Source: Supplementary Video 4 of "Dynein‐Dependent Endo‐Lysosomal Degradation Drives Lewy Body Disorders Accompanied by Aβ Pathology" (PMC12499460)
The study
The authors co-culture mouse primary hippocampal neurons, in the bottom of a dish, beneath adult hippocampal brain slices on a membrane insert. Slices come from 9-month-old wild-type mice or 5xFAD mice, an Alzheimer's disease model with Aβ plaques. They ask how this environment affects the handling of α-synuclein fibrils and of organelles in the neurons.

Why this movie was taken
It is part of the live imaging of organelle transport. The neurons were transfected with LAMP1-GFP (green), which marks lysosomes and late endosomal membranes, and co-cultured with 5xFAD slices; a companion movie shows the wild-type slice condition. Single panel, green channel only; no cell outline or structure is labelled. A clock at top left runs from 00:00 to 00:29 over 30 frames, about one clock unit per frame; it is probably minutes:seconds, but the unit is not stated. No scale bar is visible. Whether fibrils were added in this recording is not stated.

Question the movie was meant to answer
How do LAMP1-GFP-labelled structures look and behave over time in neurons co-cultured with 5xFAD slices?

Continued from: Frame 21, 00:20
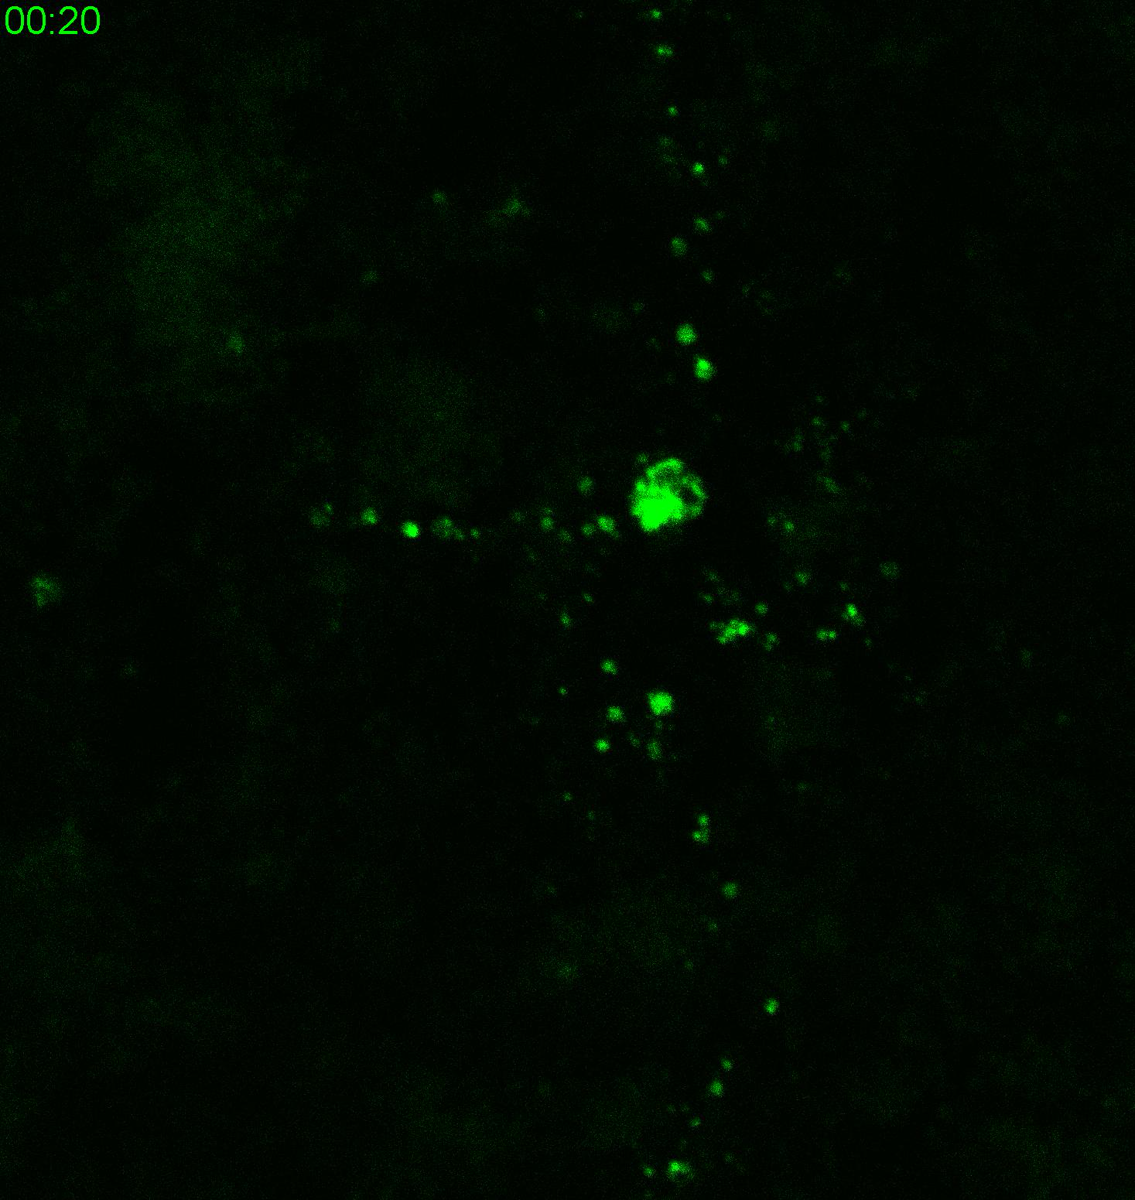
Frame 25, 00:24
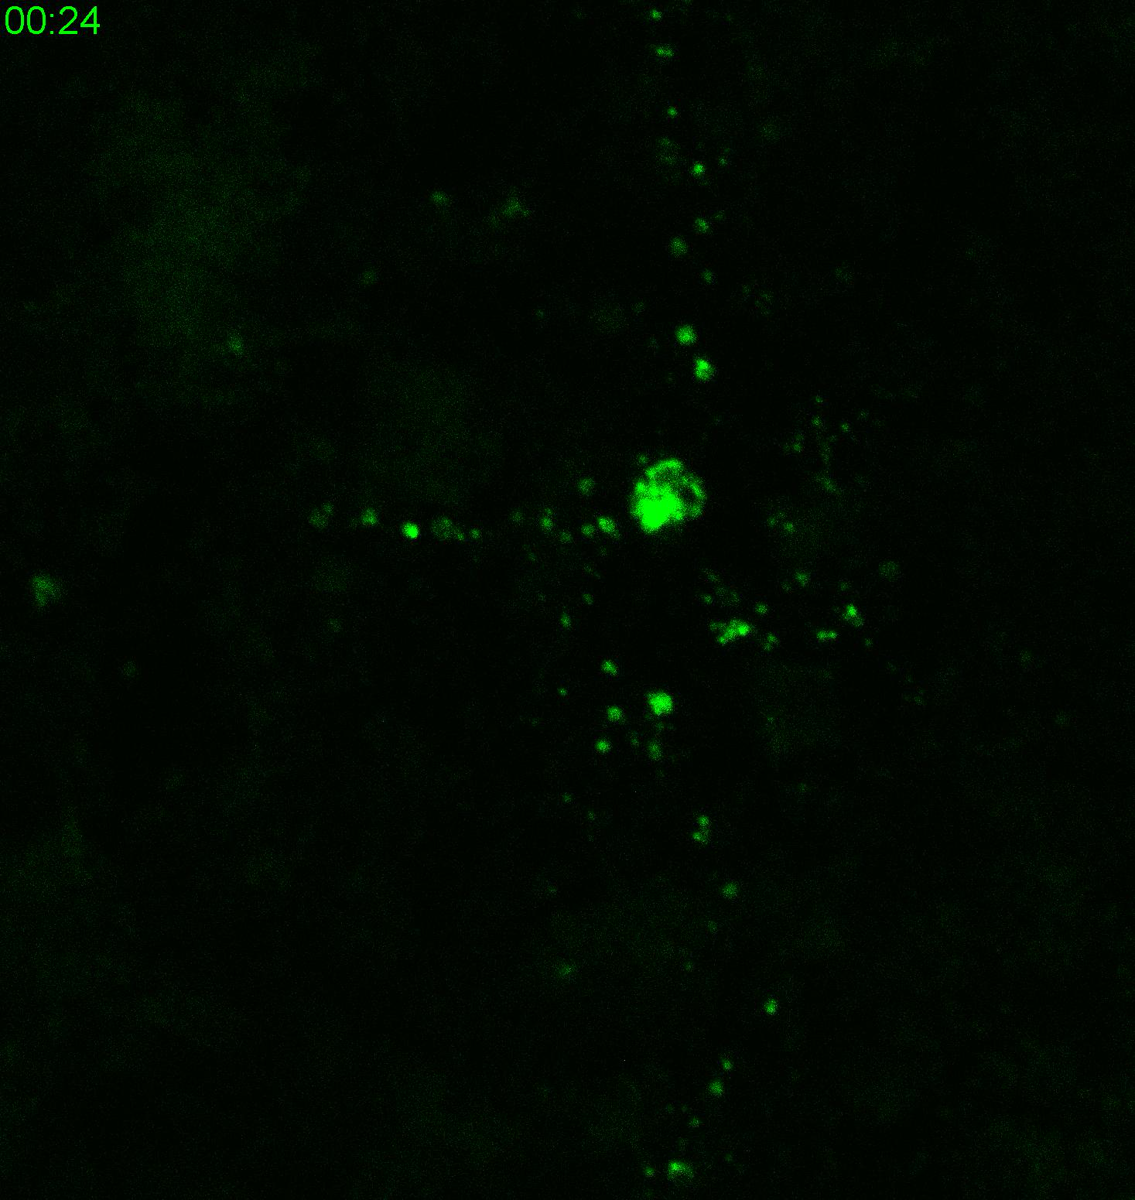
The neuron's LAMP1 organelles stay parked through this interval too, with the same order along each neurite and no visible run, fusion or fission, so traffic has not resumed.

The large LAMP1 mass keeps both dark pockets and the LAMP1 membrane between them, and its outer boundary has not expanded. The pockets' persistence in every interval makes noise a poor explanation and supports real LAMP1-poor lumens within a subdivided or packed compartment. The saturated part is now about half its starting size, and organelles throughout the neuron are about a quarter dimmer than at 00:00. The diffuse haze outside the neuron has faded even more. A smooth decline shared by separate organelles and by material outside the cell is photobleaching. LAMP1 loss through degradation would not be expected to strike all of these together.

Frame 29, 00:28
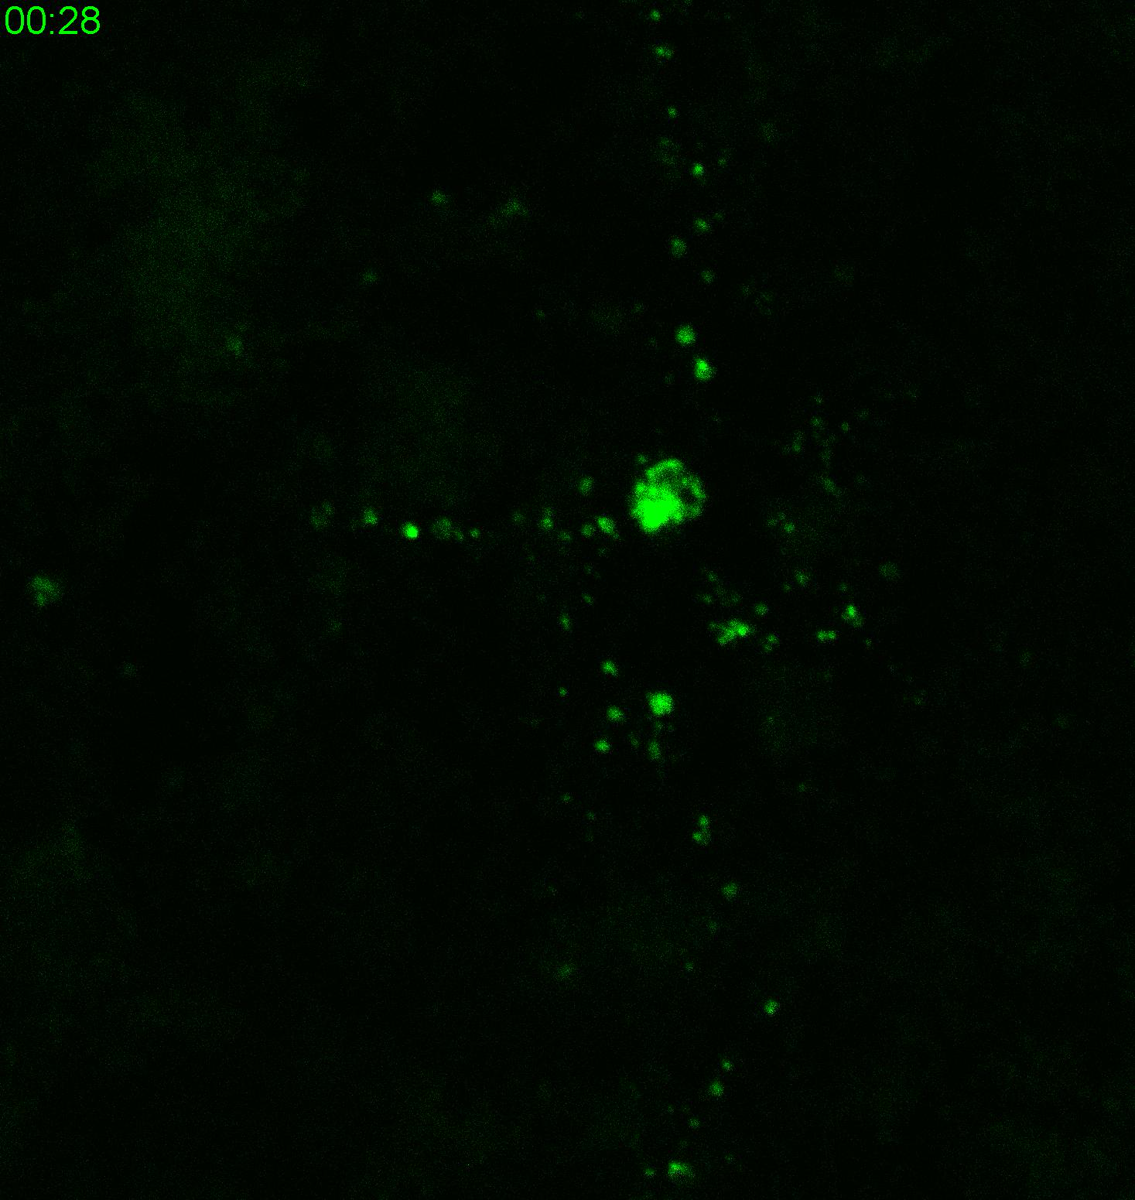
The neuron ends nearly the whole recording with its LAMP1 organelles still parked. Those in the neurites and around the probable soma keep their places and neighbours, and I see no run, fusion or fission. Even faint organelles making a run of several clock units should have stood out against this background. This is sustained stillness, but if the clock reads seconds, about half a minute cannot tell a very long rest from a permanent block.

The large LAMP1 mass keeps its outline and both dark pockets, and the flank pocket is as wide as it was at the start, so there is no vacuole growth. Organelles are now about a third dimmer than at 00:00, in keeping with bleaching.

A stable, subdivided endolysosomal compartment beside immobile lysosomes would fit stalled clearance, but LAMP1-GFP measures neither acidity nor degradation. A degenerating neuron could look the same, so linking this state to the 5xFAD slice needs many neurons of known health.

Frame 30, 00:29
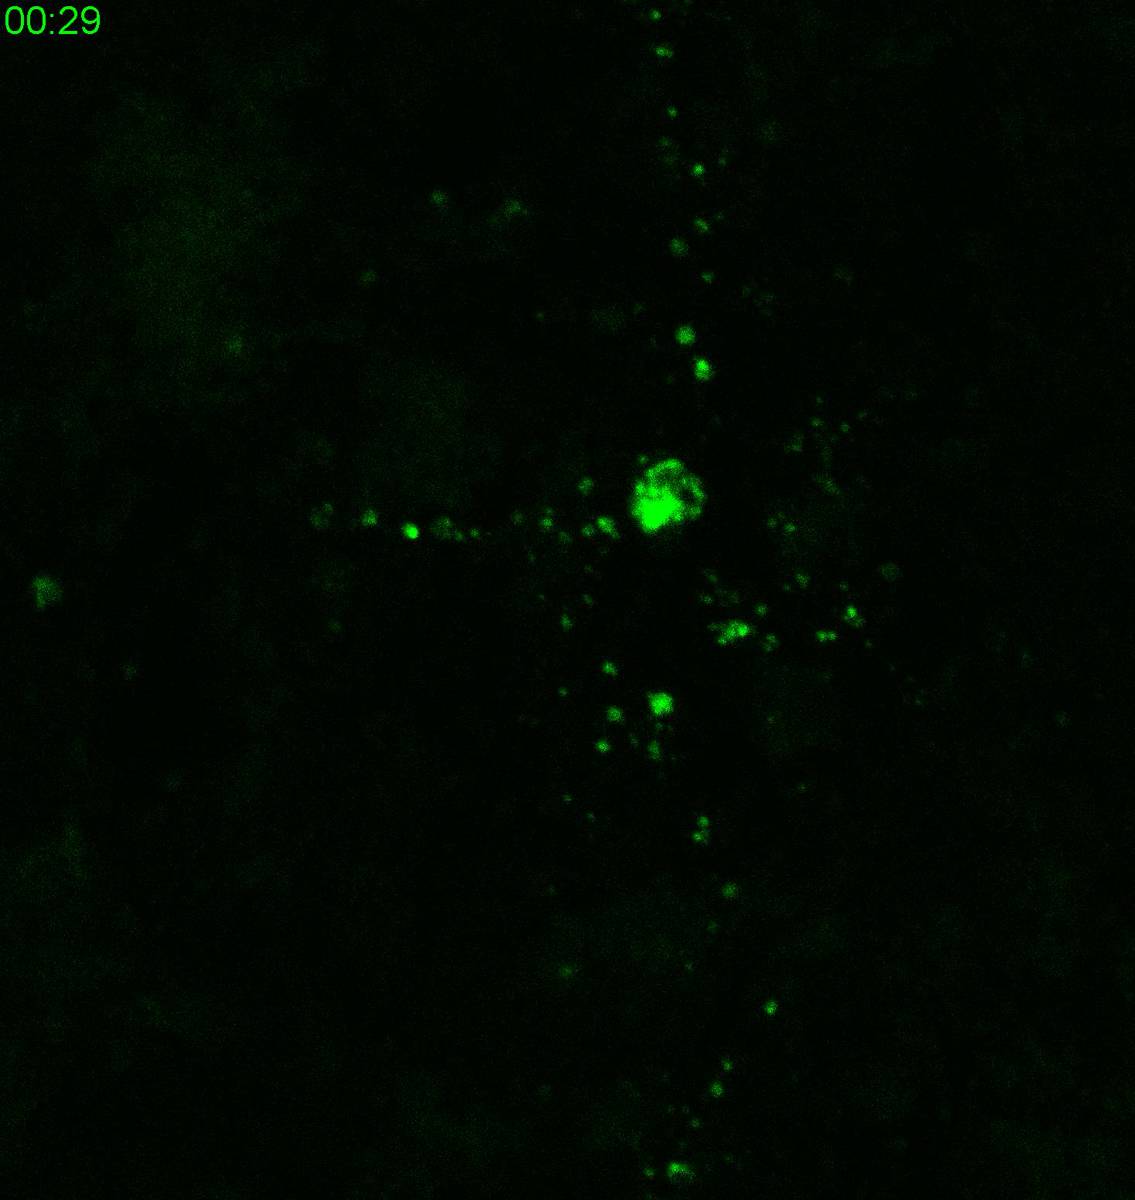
The neuron's lysosomes and late endosomes do not move over this last clock unit: each punctum along the neurites and around the probable soma keeps its place and neighbours, and none fuses, divides or sets off on a run. The large LAMP1 mass keeps both dark pockets and the membrane between them.

Across the recording, then, this neuron shows a stationary LAMP1 population beside one stable, subdivided or packed endolysosomal compartment. The companion neuron under a wild-type slice, recorded for the same clock time, behaves differently: some organelles stay fixed, but others run along its neurites, pause and reverse, and nearly half of its brighter puncta end displaced. Stillness of the whole population is therefore not what every neuron in this system shows in that time.

Tethering, balanced motors, a wider loss of motor drive or a dying cell all remain possible. The contrast fits impaired lysosome transport beneath 5xFAD tissue, but it rests on one neuron per condition. Longer recording would help distinguish resting organelles from blocked ones.

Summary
LAMP1-GFP marks the membrane of late endosomes and lysosomes. In neurons generally, dynein and kinesins carry these organelles along microtubules, and fusion with active lysosomes supports degradation. At 00:00 this neuron holds small LAMP1 organelles in single files along at least three probable neurites, with little or no LAMP1 signal linking them. Others scatter around the probable soma, beside one LAMP1 mass about seven times as wide as a typical punctum. From 00:00 to 00:29 the organelles keep their order and neighbours, with no clear run, fusion or fission. The tiny shift they share, less than half an organelle width, is stage or sample drift, and beyond it they do not measurably wander. They are probably firmly tethered, held by balanced motors, or lacking motor drive, perhaps because the neuron is degenerating.

The large mass keeps its outline. Its two dark pockets, separated by LAMP1 membrane, are present from the first frame and keep their size. They become easier to see as the saturated part shrinks steadily to less than half. Organelles all over the neuron fade by about a third over the same time, so bleaching explains the change. The mass is therefore probably a stable, packed or subdivided endolysosomal compartment, not a growing vacuole.

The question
The movie answers this partly. In this neuron under a 5xFAD slice, LAMP1 structures are mostly small, separate puncta, with one very large, lobed compartment, and all are essentially stationary. Comparing 00:00, 00:08, 00:16, 00:24 and 00:29 shows the same organelles in the same order. In the companion neuron under a wild-type slice, at the same clock, LAMP1 signal traces soma and main neurites continuously. Nearly half of its brighter puncta end more than half an organelle width from where they began, against about two in a hundred here, and some run, pause and reverse. The comparison fits reduced lysosome transport under 5xFAD tissue. It does not prove that the tissue caused it, because there is one neuron per condition and this one may be unhealthy. If the clock reads minutes, fast runs between frames could be missed. Degradation was not measured.

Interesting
1. The large mass may be packed endolysosomes, a subdivided swollen one, the LAMP1 cluster of a shrunken soma, or material from a dying or engulfed cell. I am confident it has LAMP1-poor pockets, but unsure of its identity. Correlative electron microscopy, with dyes for acidity and cathepsin activity, would distinguish these.

2. Organelles rest in every probable neurite at once and do not even jiggle measurably, while the wild-type companion has moving ones. Many local tethers, a cell-wide loss of motor drive, or broken neurites in a dying cell could explain this. I am confident about the stillness, but not the cause. A cytoplasmic fill, a viability dye and imaging of mitochondria, ATP and microtubule plus ends in the same neuron would help, with many neurons per slice type.

3. Some organelles in the side neurite look broad, dim and patchy beside compact ones. They could be swollen endolysosomes or small clusters, with low confidence because defocus could mimic either. In 5xFAD and other amyloid mouse brains, LAMP1-rich lysosomes lacking detectable hydrolases gather in swollen neurites around plaques (PMC8254260), but whether these organelles are alike is unknown. Super-resolution z-stacks with a loaded dextran would test for real lumens, and endogenous LAMP1 staining in untransfected neurons would test for an overexpression effect.

